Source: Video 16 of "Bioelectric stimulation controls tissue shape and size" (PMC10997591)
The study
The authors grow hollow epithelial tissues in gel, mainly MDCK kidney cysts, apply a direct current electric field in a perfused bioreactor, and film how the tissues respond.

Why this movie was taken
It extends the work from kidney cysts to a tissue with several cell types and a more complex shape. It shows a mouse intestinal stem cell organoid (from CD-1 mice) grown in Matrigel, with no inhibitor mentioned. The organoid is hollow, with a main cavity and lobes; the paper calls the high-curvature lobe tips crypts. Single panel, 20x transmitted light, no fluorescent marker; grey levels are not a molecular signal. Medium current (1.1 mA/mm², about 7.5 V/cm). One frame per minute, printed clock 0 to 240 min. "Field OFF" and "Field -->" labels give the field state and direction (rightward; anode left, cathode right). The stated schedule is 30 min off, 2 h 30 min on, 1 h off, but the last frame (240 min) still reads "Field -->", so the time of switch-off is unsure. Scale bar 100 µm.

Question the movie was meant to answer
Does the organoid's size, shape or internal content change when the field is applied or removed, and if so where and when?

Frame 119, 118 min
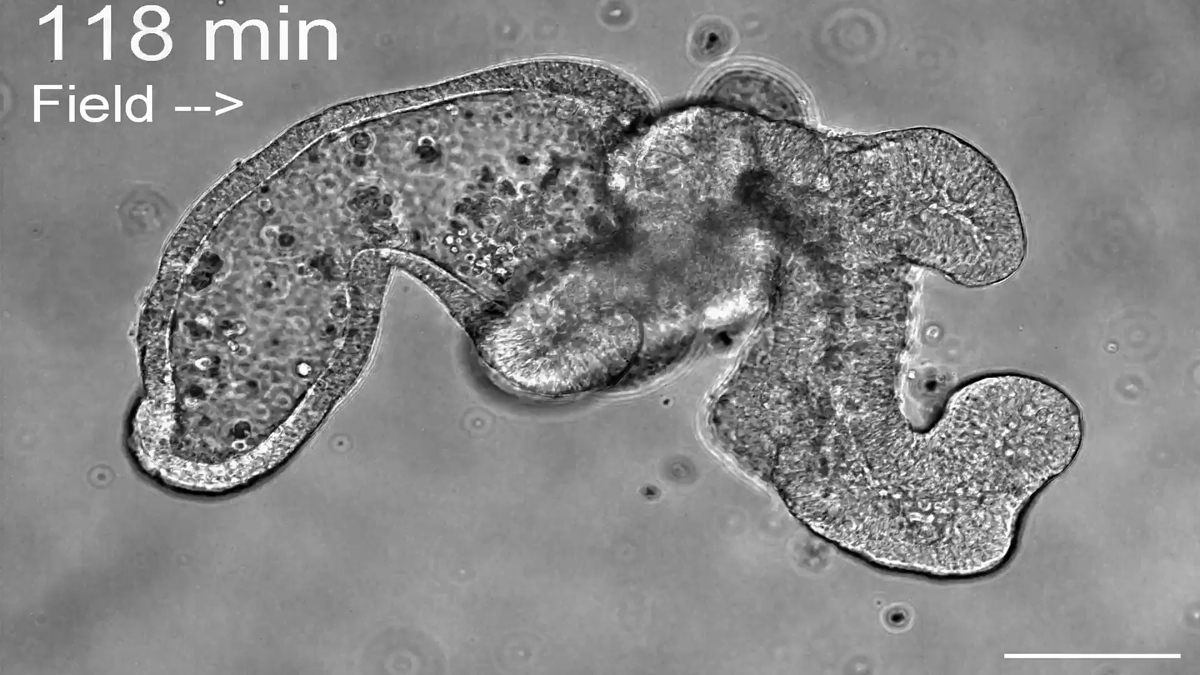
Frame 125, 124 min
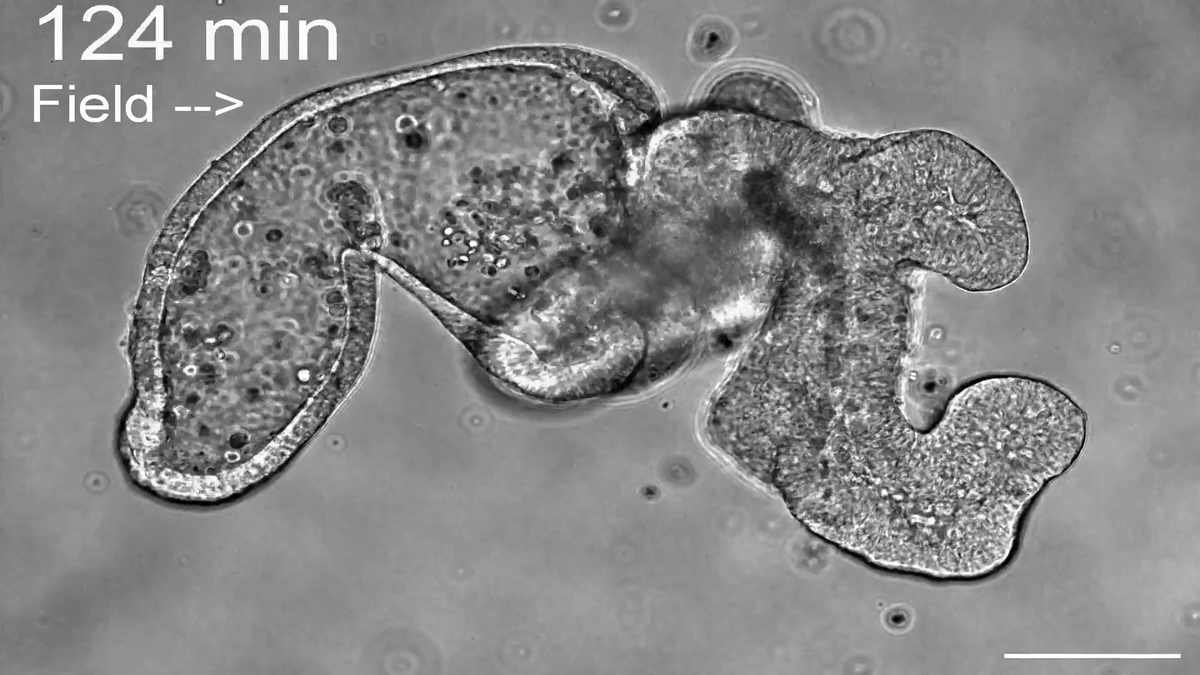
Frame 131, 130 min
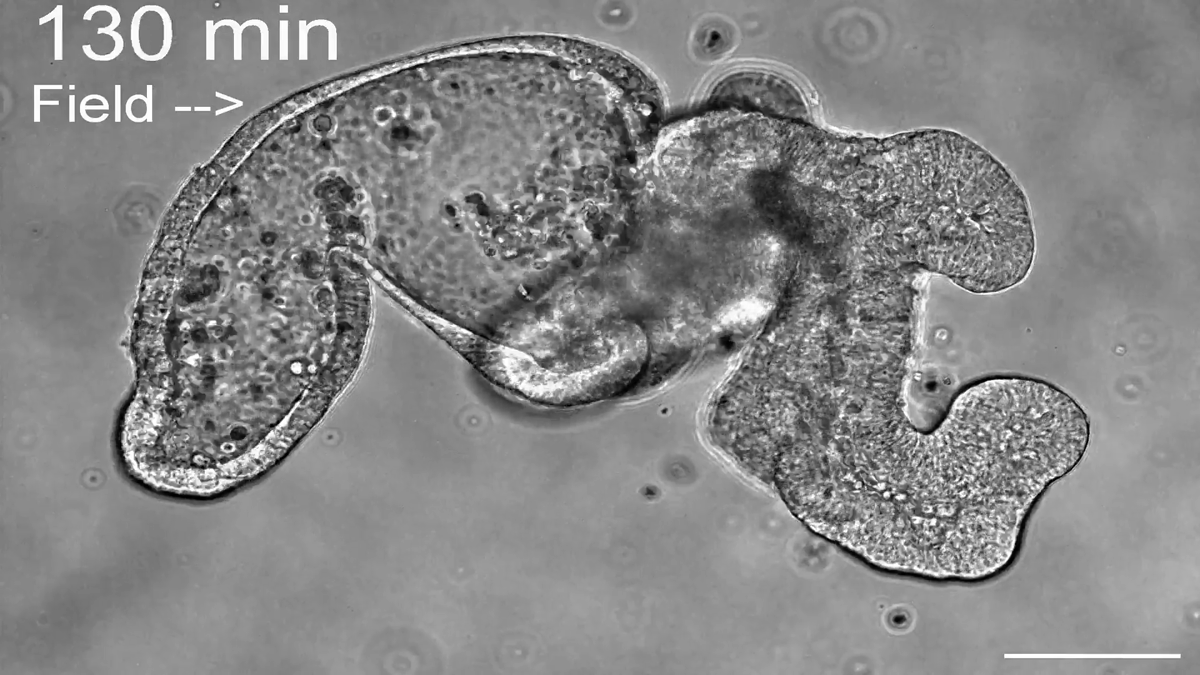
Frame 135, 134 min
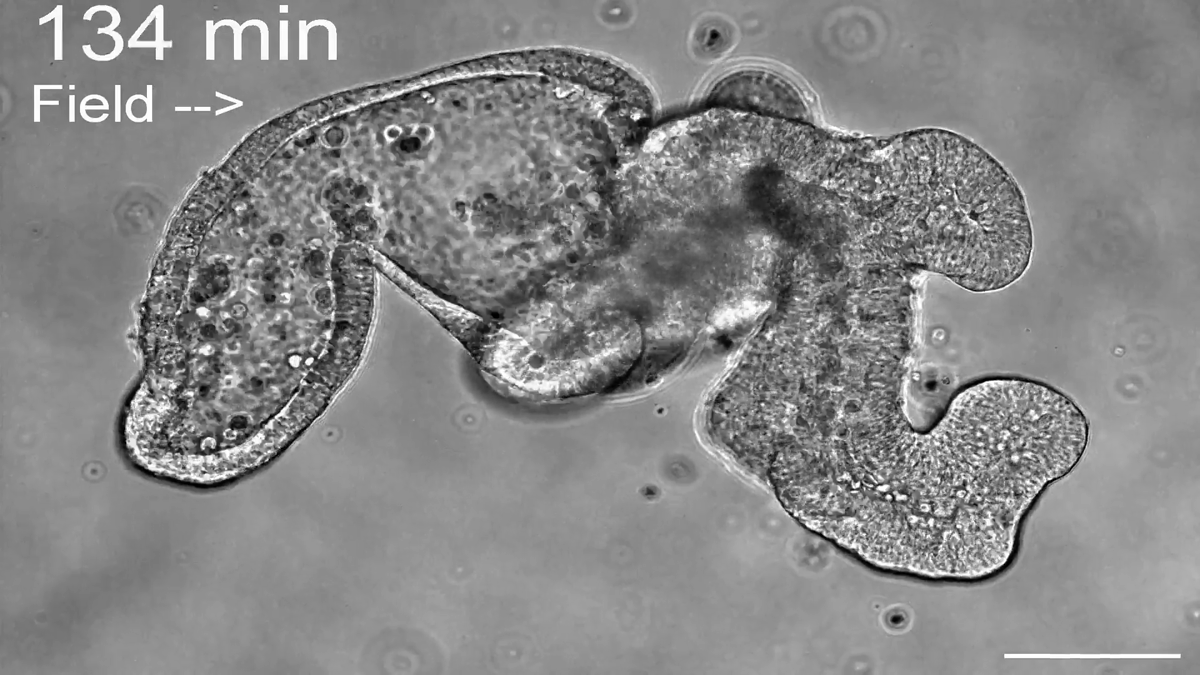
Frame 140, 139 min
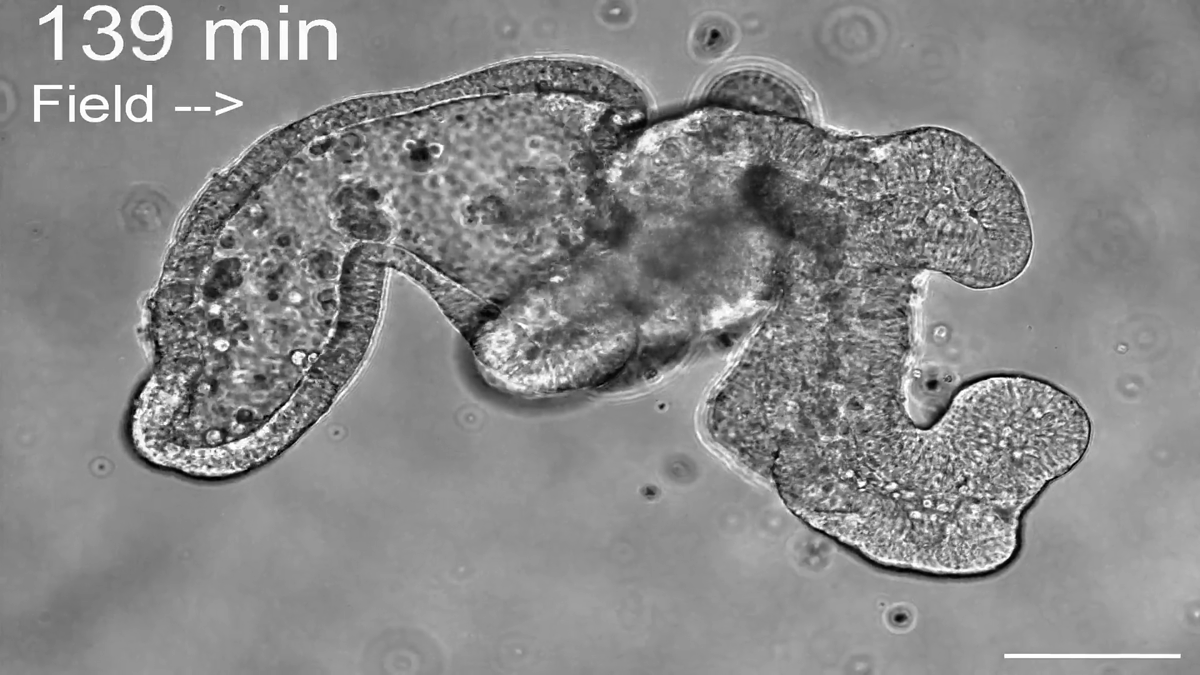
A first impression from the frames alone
Abrupt reversal from fastest inflation to deflation while the schedule still has the field on. The outer basal surface bulges fastest between 118 and 130 min. It then draws in by 8 to 9 µm within about four minutes from 130 to 134 min, some 50 min before scheduled switch-off. A switch this sharp, straight after peak stretch, is easier to explain by a threshold event (junction opening, small tear, valve-like passage into another cavity) than by fading ion secretion. It suggests that the maximum volume is set by a mechanical limit and not by stimulus duration. The leak itself is inferred; no hole is resolved.

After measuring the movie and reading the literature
Electrically swollen gut organoid lobe suddenly lets go
In one mouse gut organoid (1 of 2 filmed), a lobe swelling in an electric field turned within one to two minutes from near its fastest swelling to rapid shrinking, about 50 minutes before the scheduled switch-off; a leak is the likeliest cause but was not seen.

What cannot be tested comes first: this movie has no tracer, junction marker, current log or depth. A leak, a current drop and transfer into a hidden cavity cannot be told apart directly. The only other organoid movie (Movie 17) swelled about 8% and is no fair test, so everything below is one event in one lobe of one organoid.

That event is real. The anode-side lobe swells slowly after the field comes on and faster from about 115 minutes. Its proximal surface advances at 1.7-1.8 µm/min until 129 minutes, then retreats at 3.7 µm/min between 130 and 131. From 130 to 134 minutes it draws in by 6-10 µm, and the bottom of the tip by 8.3 µm. The tip's left face and the anode-side arm hardly move, by 0.8 and 1.5 µm, so the retreat is not uniform. Background debris shows no jump in position or focus at 130-131.

Shrinkage slows with a time constant of about 9 minutes, stops with the lobe at about 1.36 times its starting area, and resumes at about 165-178 minutes. A sudden rise in outflow explains this best. But no hole or jet was found, and a stop in secretion would also give a slowing decay. The right half of the organoid rose 2.7% before 130 and then dipped, at the same minute. That may be passive pull, yet it leaves room for a global cause such as a current drop.

I first read the distal half as yielding before the proximal half. The support is thin: distal area fell only 1.5% between 124 and 129 minutes, one face of the tip did not recede, and the tip may simply have swung. The broken apical line near the crypt neck was judged by eye.

The source paper already reports the principle in MDCK cysts: bursting, a capped size and sudden drops, with field-on rupture in Movie 5. For organoids it describes swelling only; Figure 6 stops at 100 minutes of stimulation, apparently this movie's peak. Sudden collapse of unstimulated pancreas-derived organoids, modelled as shell rupture, is published. What is left as new is one finely timed example in a stimulated gut organoid. A mechanical limit is plausible here but not shown.

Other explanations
1. Unlogged current drop at 130 min: about 17%. Explains a sharp onset and the right half's co-timed peak: its area rose 2.7% from 118 to 130 min, then fell 0.8% by 134, and its upper edge peaks at 131. That echo could also be passive pull or shared pressure. Against: the bottom of the tip recedes at 127-129 while the proximal arm still expands, but this is weak because the tip's left face does not recede then. The printed label stays on but is unreliable. Movie 17 shrinks (1.08 to 1.066) at about 180 min, as scheduled, but a shared run is unproven.
2. Transfer into the opaque central cavity, valve-like: about 10%. Visible right lobes gain nothing after 130; the central body cannot be measured.
3. Active contraction, or abrupt biological shut-off of secretion: about 11%. No marker; the inward wall motion alone cannot exclude it. Slow fading alone does not readily turn +1.7 into -3.7 µm/min in two minutes.
4. Focus, drift or splice: about 2%. Checks at 130-131 are clean.

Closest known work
Nearest, PMC10997591 (source, opened): field-on rupture and deflation of MDCK cysts, with a capped size. Differs: kidney cysts, 10 min/frame; no organoid deflation described.
PMC7903752 (opened): unstimulated pancreas-derived organoids inflate then 'suddenly' collapse; modelled as shell rupture past a stretch limit. Differs: tissue, no field, 30 min/frame.
PMC13571819 (review, opened): tension above adhesion force breaks junctions and may rupture a lumen. General theory.
PMC6773445 and PMC11999871 (abstracts only): pressure feedback on ear size; lumen volume and intestinal organoid shape. Neither abstract mentions sudden release.
Left as new: one example, at 1 min/frame, in a field-stimulated mouse gut organoid, with partial two-step shrinkage. Cause not new.

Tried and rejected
- Focus, drift or splice at 130-131: not supported.
- Shared-run test by background brightness: r about 0.7 at lag 0 but equally at lags ±2 and ±4, so a periodic artefact and not evidence. Stage jitter, x r=0.48 at lag 0 against 0.2-0.26 at ±1, is only a hint.
- Exit jet or tear: none found by velocimetry, difference images or a close view of the neck.
- Gain of area in the right lobes after 130: none, but a small rise before it.
- 'antarm left' before 128 and late 'prox_bottom' and 'tip left' tracks jump between features.
- Wall thickness and apical-line loss were not measured.
- Movie 4 area trace was rejected because of merging. A check returned nothing; repeated as a check.
- Narrowed from my first draft: debris drift (up to 3 px by 134, not 2), right-lobe change (2.7%, not 1-2%), and the distal-first claim.

